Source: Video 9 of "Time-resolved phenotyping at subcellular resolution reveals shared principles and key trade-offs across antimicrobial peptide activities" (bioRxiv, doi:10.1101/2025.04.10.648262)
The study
The authors use time-lapse microscopy and microfluidics to compare how natural antimicrobial peptides and synthetic mimics act on Escherichia coli, in sparse and dense populations.

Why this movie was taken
It belongs to the dense-population experiments. E. coli (strain CJW7859, carrying HupA-msfGFP, a DNA marker not displayed here) sit in dead-end trenches about 7 µm wide and 34-38 µm deep, open at the top to a feeding channel with constantly flowing medium. LL-37 (4X MIC) is supplied in that medium at 30°C; the label "+ LL-37" marks its presence. No dye is attached: the signal is the peptide's own weak fluorescence, mainly in the red channel. Panels: left, phase contrast; middle, LL-37 signal (black-purple low, orange-yellow high); right, overlay. The left trench is empty; the other two hold cells. The clock appears to be h:min, 00:00 to 03:40, with about 1 min per frame. The scale bar length is not stated.

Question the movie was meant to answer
Where does LL-37 go over time in empty and cell-filled trenches, and what happens to the cells?

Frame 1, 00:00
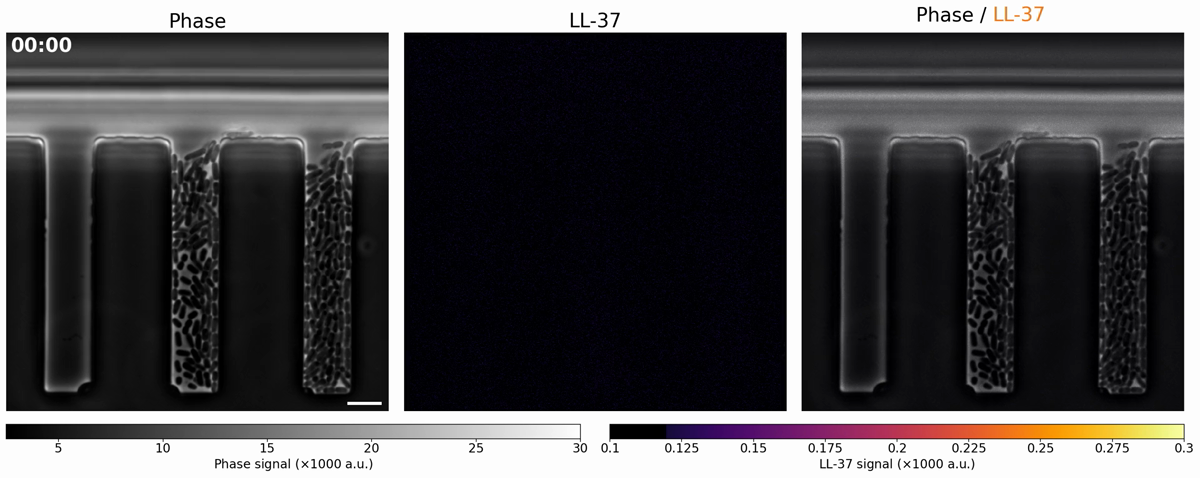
The two occupied trenches hold dense, apparently intact *E. coli* populations that LL-37 has not yet detectably reached. The rods are uniformly phase-dark, as expected of cells retaining dense cytoplasm, though one frame cannot prove they are growing. The population packs more tightly in the right-hand trench, while the middle one keeps more fluid-filled gaps; a few cells sit at the mouths, where growth normally pushes surplus cells into the flow.

Medium sweeps past the open ends, but nutrients and peptide must enter these dead ends mainly by diffusion. A small peptide should cross an empty trench of this depth within seconds, so a much longer delay among cells would point to capture by the cells rather than slow transport alone.

LL-37 is a cationic, amphipathic human peptide. From other work, it binds the anionic lipopolysaccharide of the outer membrane, then permeabilizes the envelope and can accumulate on intracellular polyanions such as nucleic acids. The experiment asks whether cells near the mouth soak up peptide and thereby shield deeper siblings, with the empty trench as the control for access.

The "+ LL-37" label is absent and the peptide channel shows only noise, so cellular autofluorescence contributes little and a later rise can reasonably be read as peptide.

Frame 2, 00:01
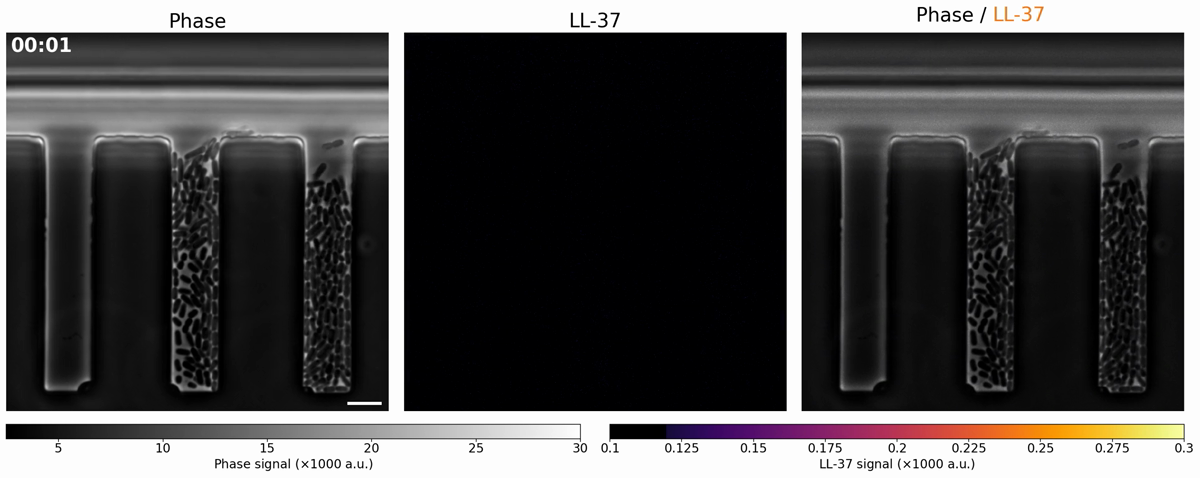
The *E. coli* populations remain unexposed as far as this movie can show, but the cells at the open ends are loosely held and rearrange within a minute. In the right-hand trench, the dense front has retreated from the mouth, leaving only a few rods in a fluid-filled gap; near the middle trench's mouth, cells have also changed position. Growth over one minute at 30°C would lengthen cells only slightly, so this is probably flow removing mouth cells, together with repacking, rather than growth or death. Motility could contribute, but single cells cannot be followed reliably across this interval.

The remaining rods stay phase-dark, with no sign of lost cytoplasm. No LL-37 accumulates on cells or in the empty trench, and the "+ LL-37" label is still absent; the faint background falls across the whole field, so it is not peptide moving. Cell loss before treatment matters because it changes how many binding sites the arriving peptide will meet near the mouth.

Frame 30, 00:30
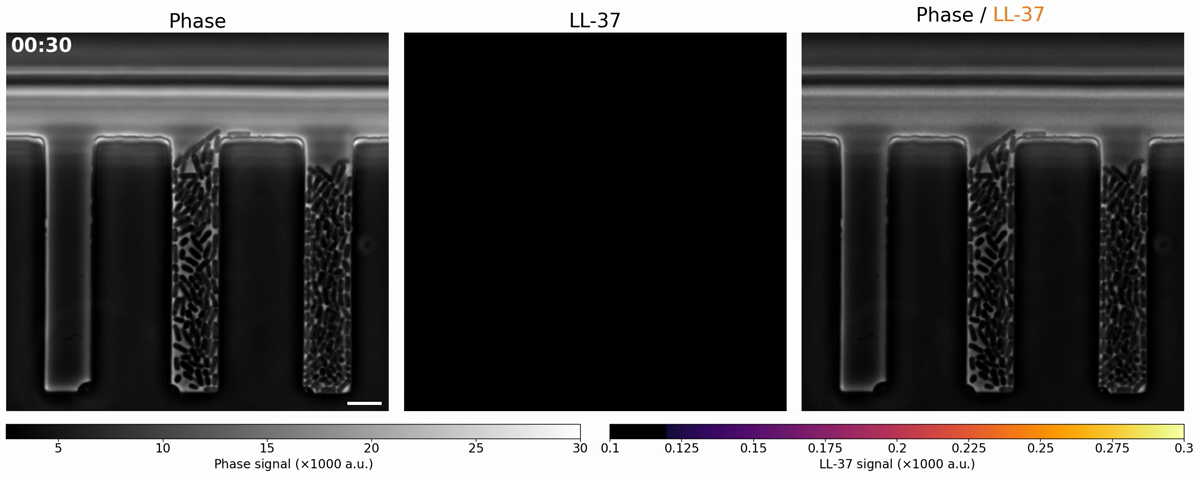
The untreated *E. coli* populations are growing, with each trench balancing new biomass against loss into the flow. Both packed columns slide outward continuously: over the half hour, cells near the mouth move about 4-7 µm while cells at the floor stay put. Such a graded displacement means the column expands along its length, by roughly 30-45% per hour, as growth would produce and flow drag alone would not. A short chain of rods on the ledge between the occupied trenches lengthens by a similar amount, about a fifth between 00:11 and 00:25, although only a shorter rod remains there at 00:30.

At the right-hand mouth, the front refilled most of its gap, then fell back and advanced more than once, as flow stripped off exposed rods. Cells stay phase-dark throughout, with no visible lysis, and the middle population still has more fluid between its deeper cells.

LL-37 remains undetectable and its label absent, so this half hour is the pre-treatment baseline: slower outward movement after peptide arrives would suggest growth arrest or a blocked mouth.

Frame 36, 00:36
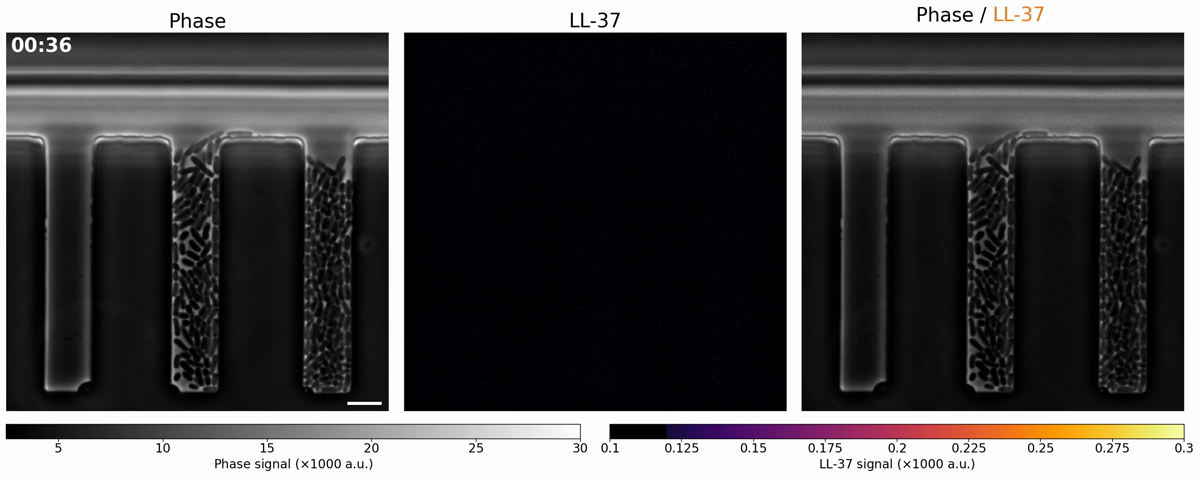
The *E. coli* populations are still in their untreated steady state, with growth feeding cells to loosely held mouths. In the middle trench, the rods that had bridged a triangular fluid gap reoriented over about three minutes and now lean out toward the ledge. The front of the right-hand population stays just below its mouth, with only a few rods changing position. Below these fronts, both columns move outward by about 1 µm in six minutes, and progressively less toward the floor, so pushing by growing cells is the likely driver, with drag from the passing medium acting on the outermost rods. Cells at all depths remain phase-dark, so there is no sign of cytoplasm loss.

LL-37 has not demonstrably arrived. The faint rise at 00:35-00:36 covers solid walls, the empty trench and cells alike, and similar small fluctuations occurred earlier, so background is the likelier reading. Peptide beginning to enter the medium cannot be excluded, but none is visibly concentrated on cells, and the "+ LL-37" label is still absent.

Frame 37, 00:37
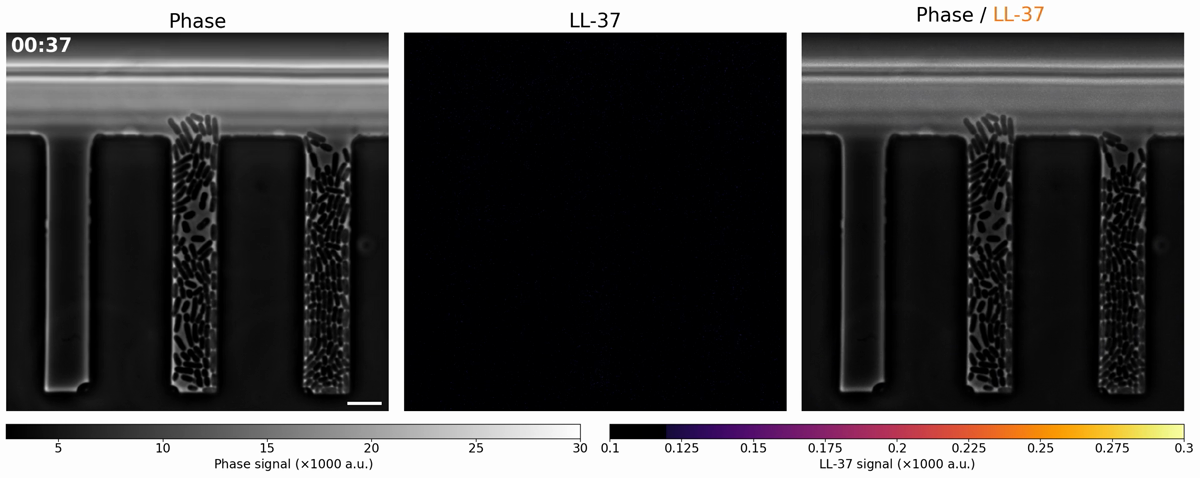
The *E. coli* populations have been displaced outward and loosened, too abruptly for growth to explain. In the middle trench, the upper block of rods shifted several micrometres within a minute and now fans out into the feeding channel, while the fluid gap behind it widened. Growth had been moving the column top by only about 0.2 µm per minute, and pushing from below would tend to close that gap rather than open it.

The change reaches deep. In both trenches most of the column is rearranged, and only the innermost quarter keeps roughly its pattern. The right-hand rods, which had overlapped, now lie in well-resolved single files, and a few sit at its mouth above a fluid pocket. The empty trench and channel also look different in the same minute, so a shared pressure or flow disturbance, perhaps from switching medium, is the likeliest cause, although no switch is marked and a focus change exaggerates the contrast. Fanned rods persisting in the channel suggest weak flow at this moment, yet the rods on the neighbouring ledge are gone.

All cells remain phase-dark, so this is movement, not lysis. LL-37 is undetected; the faint earlier rise has faded, supporting background fluctuation.

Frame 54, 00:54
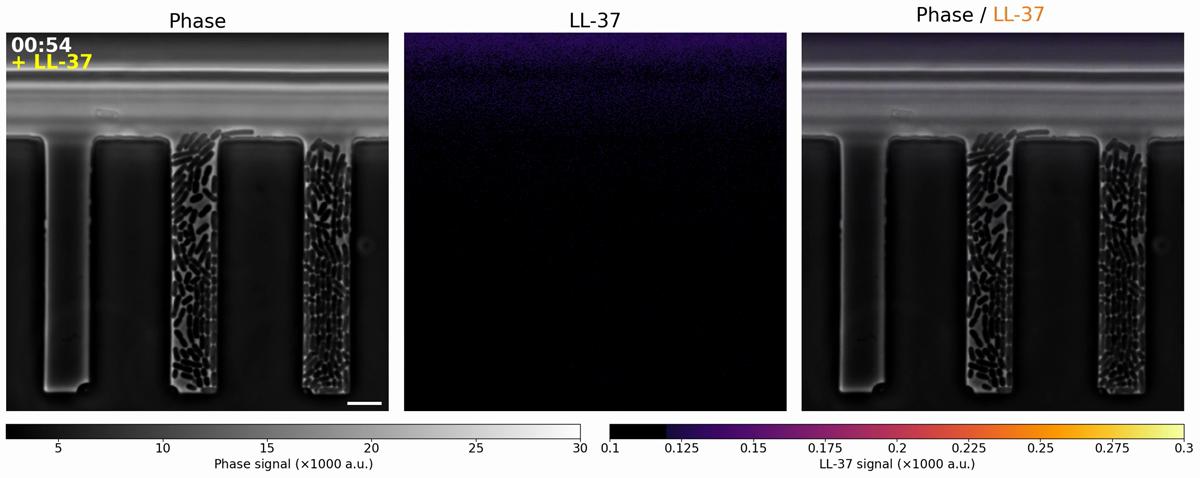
LL-37 has very probably just reached the feeding channel, but none is detectably concentrated on the *E. coli*. The "+ LL-37" label appears at 00:42, yet the channel signal stays at background through 00:51 and only begins to rise at 00:52-00:53, so the peptide was probably delayed by tubing volume or by adsorption to tubing and channel walls. Unlike the earlier field-wide flicker, this rise starts on the side of the channel farthest from the trenches and fades toward them. In smooth microchannel flow, incoming peptide may cross between streams mainly by diffusion, so this is probably a concentration gradient, although differences in fluid depth could add to it. The empty trench is still dark, so the dark occupied trenches do not yet show shielding by cells.

Cells remain phase-dark, with no visible lysis. The middle trench's protruding rods bend downstream and end up along the ledge, consistent with flow drag, while its large fluid gap breaks up among shifting cells. The right-hand population refills its mouth by 00:43, probably through growth and repacking.

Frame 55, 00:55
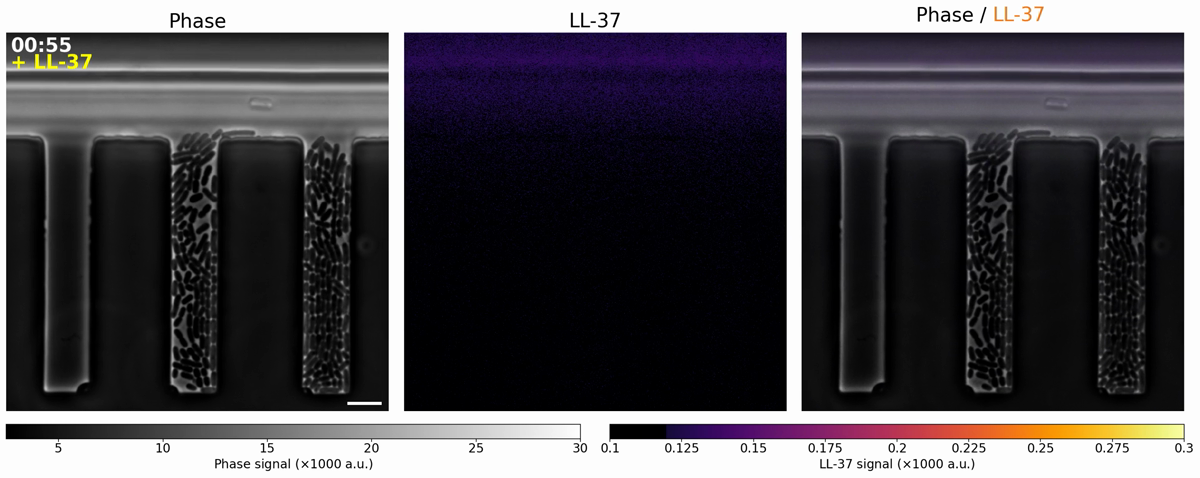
LL-37 is spreading across the feeding channel toward the trenches. On the far side, its signal gains only a little in this minute, while on the trench side it more than doubles above background. Peptide is therefore crossing the stream rather than merely growing more concentrated everywhere, which supports reading the faint earlier rise as its arrival. The glow now extends weakly past the channel edge, but it spans solid wall as well as trench mouths, so out-of-focus light from the channel explains it better than peptide advancing among the cells.

The empty trench still has no clear signal of its own, although free peptide should diffuse into it within seconds. The trenches hold only about one to two cell layers, so their fluid is probably too shallow for dilute peptide to be seen. A dark trench therefore does not prove that peptide is absent; detection will probably require LL-37 to concentrate on or in *E. coli*.

No such accumulation is visible yet. Cells at all depths stay phase-dark, and only some rods near the mouths shift, as they did before treatment, so no peptide effect is visible.

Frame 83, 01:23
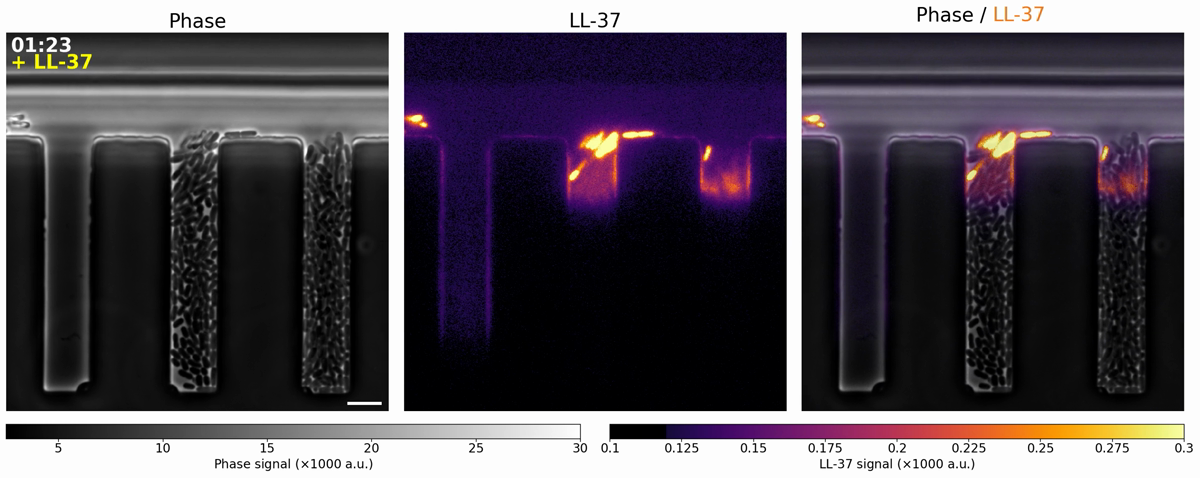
LL-37 has entered the trenches, and the *E. coli* nearest the mouths are capturing it. Its front has reached about three-quarters of the empty trench's depth but only about 30% among cells, where it slowed early and the signal behind it kept rising. That supports shielding: outer cells bind peptide before it reaches deeper ones.

Uptake is uneven. Exposed rods at the middle mouth and on the ledge brightened by 01:09 and saturated the display by 01:14, while neighbours stayed moderate. By 01:23 a cell in each occupied trench had followed. Abrupt brightening of single cells probably marks envelope failure and flooding of the cytoplasm. The ledge pair, which lengthened until about 01:03, shortened by roughly a tenth as it loaded and then stayed that length; in other work, LL-37 uptake likewise accompanies growth arrest and slight shrinkage (PMC6298785).

Deeper cells stay dark. The middle trench's gaps shrink, suggesting growth, yet both columns nearly stop moving outward, so new cells may be filling space behind arrested mouth cells, or growth has slowed.

My earlier estimate of entry within seconds was wrong: filling takes over 20 minutes, probably because LL-37 adsorbs to the walls, whose edges glow.

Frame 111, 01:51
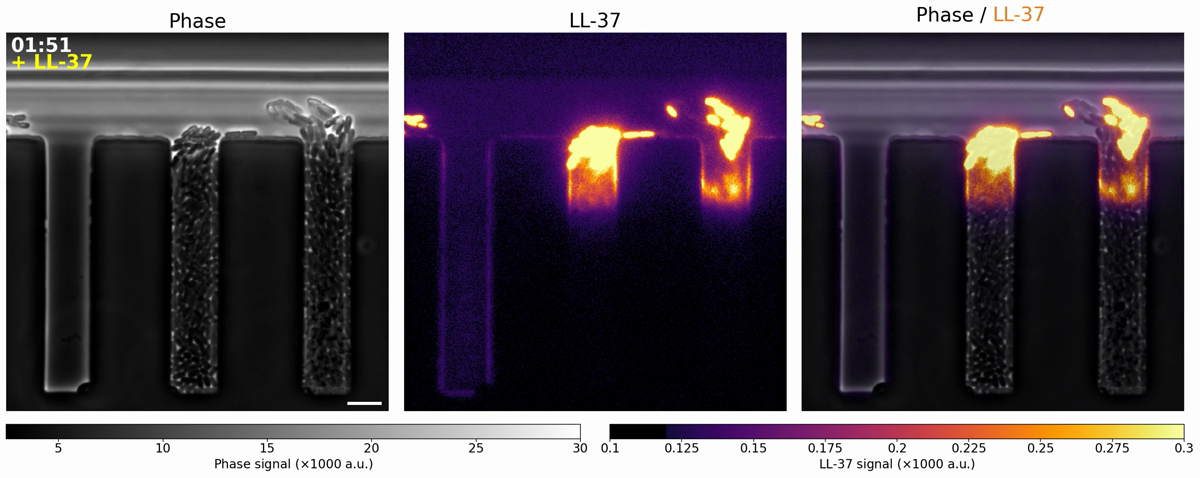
The outermost *E. coli* now hold most of the LL-37, while shielded cells keep growing against the plug they form. Peptide reaches the floor of the empty trench by about 01:32, yet its front among cells stays near one-third depth.

In the middle trench, saturation spreads through the mouth cells by 01:32, then nearly stops, probably because dying cells expose abundant intracellular binding sites and become a sink. Below this plug the column is being compressed: between about 01:25 and 01:47 its outer third creeps outward by 1-2 µm while its deep half is pushed about 1 µm toward the floor, closing the remaining gaps. Displacement in both directions fits expansion of packed, growing cells behind a jam, whereas the ledge rods keep their length.

In the right-hand trench, saturation spreads cell by cell, and between 01:46 and 01:51 rods are extruded into the channel. Growth pressure probably drives this, perhaps by releasing a jam. Some expelled rods remain dim, so uptake is still uneven.

The deeper bright band stays put while cells within and above it move, so I may have credited cells with some peptide that is bound to trench surfaces.

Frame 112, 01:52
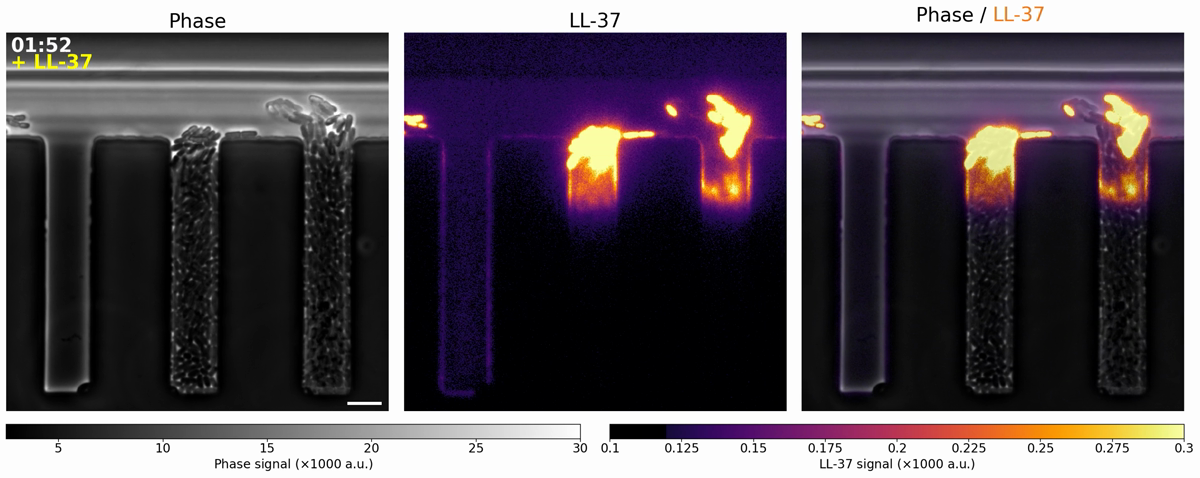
The peptide-loaded *E. coli* and their shielded siblings hold their positions over this minute, with no new cell visibly flooding. In the middle trench, the boundary between saturated mouth cells and the moderately labelled zone below is unchanged, and the LL-37 front stays near one-third depth. Any further uptake by the saturated cells would be hidden, because they already exceed the display range.

In the right-hand trench, the burst of extrusion has paused. Several expelled rods remain dim although they now sit in flowing peptide beside saturated neighbours, so a minute of direct exposure is not enough to load them. This fits the idea that LL-37 floods a cell only after its envelope fails, at a time that differs between cells.

The slight dimming in the empty trench is no larger than earlier background flicker, so it does not show peptide loss. Deeper cells stay phase-dark and unlabelled, but one minute is too short to judge their growth.

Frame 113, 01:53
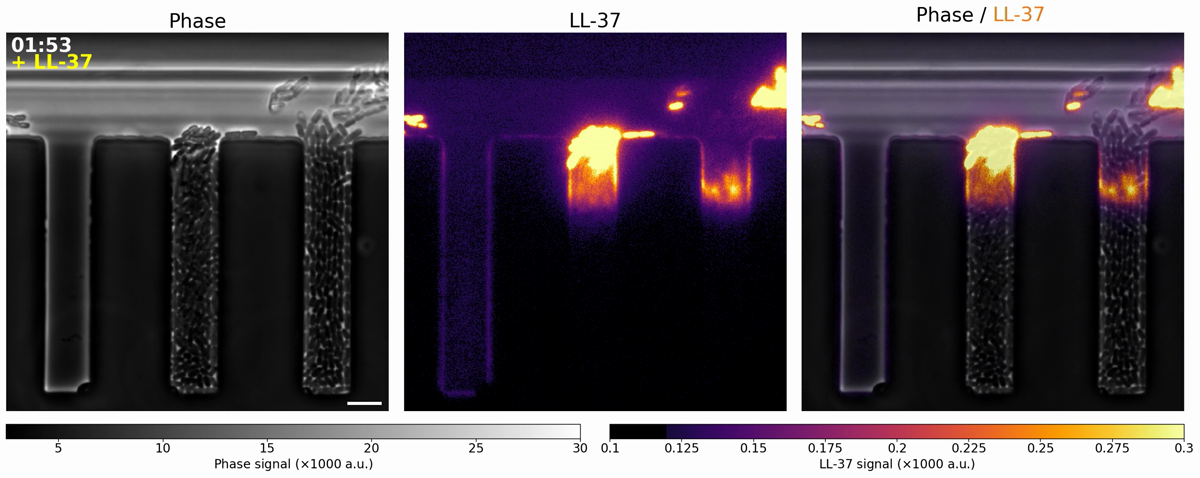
The right-hand *E. coli* population has thrown off its LL-37-loaded cap, replacing a dying plug with barely labelled siblings from below. The saturated cluster moves several micrometres into the channel and downstream, while dim, phase-dark rods fill the mouth and fan out behind it. The deeper rods now line up along the trench, as expected if the column slid outward. Growth supplied the cells over time, but a shift this fast probably released stored pressure as a jam gave way, helped by flow drag. The pause I noted at 01:52 was only brief.

The deeper LL-37 band barely changes as the column appears to slide past it, strengthening the case that much of it is bound to trench surfaces. The middle trench keeps its plug.

Losing the cap removes a peptide sink and exposes fresh cells. Among the rods already in the channel, a second one now glows moderately, probably an early stage of loading, though its identity is uncertain.

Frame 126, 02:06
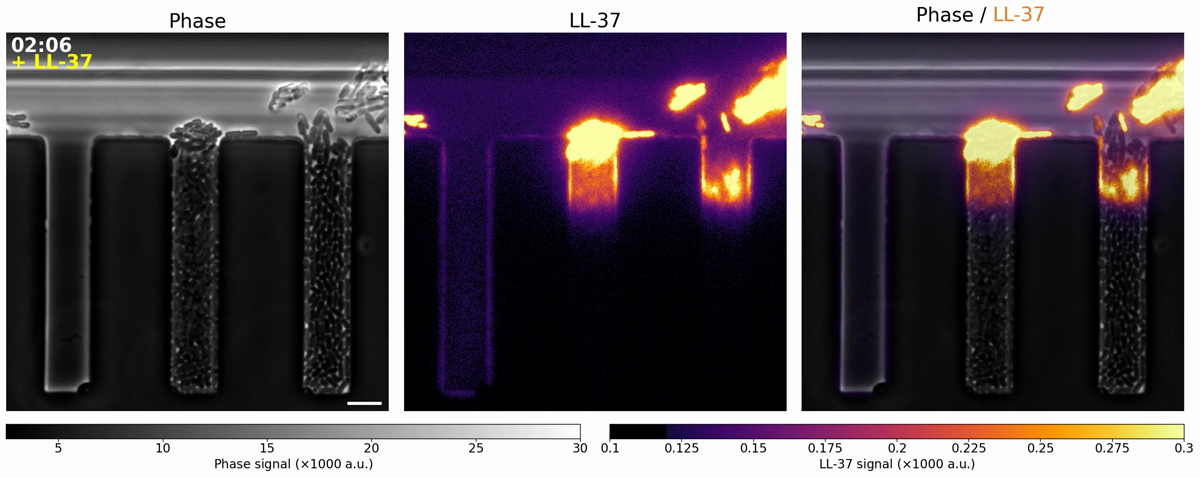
LL-37 is now loading the expelled *E. coli* one after another, while the siblings still packed in the trenches stay shielded. The moderately glowing rod in the small channel group saturates by 01:55, supporting my reading of early loading, and its remaining neighbours follow by about 02:02. Saturation also spreads through the larger expelled cluster toward the right-hand mouth. The rods left at that mouth stay dim for at least ten minutes. By 02:06 some begin to glow, and one rod just outside saturates within about two minutes. Long, variable delays followed by rapid filling fit gradual envelope damage and then sudden failure.

The LL-37 front does not advance appreciably in either occupied trench. The right-hand band brightens unevenly in place, so some cells there may be loading in addition to surface binding. The middle plug bulges outward by roughly 1 µm, mostly after 02:04, while the band beneath stays put. Cells slide outward with it only in the outer 10-14 µm of the column, and deeper ones hardly move, so the push probably comes from cells in and just below the band, while the deepest cells remain tightly confined.

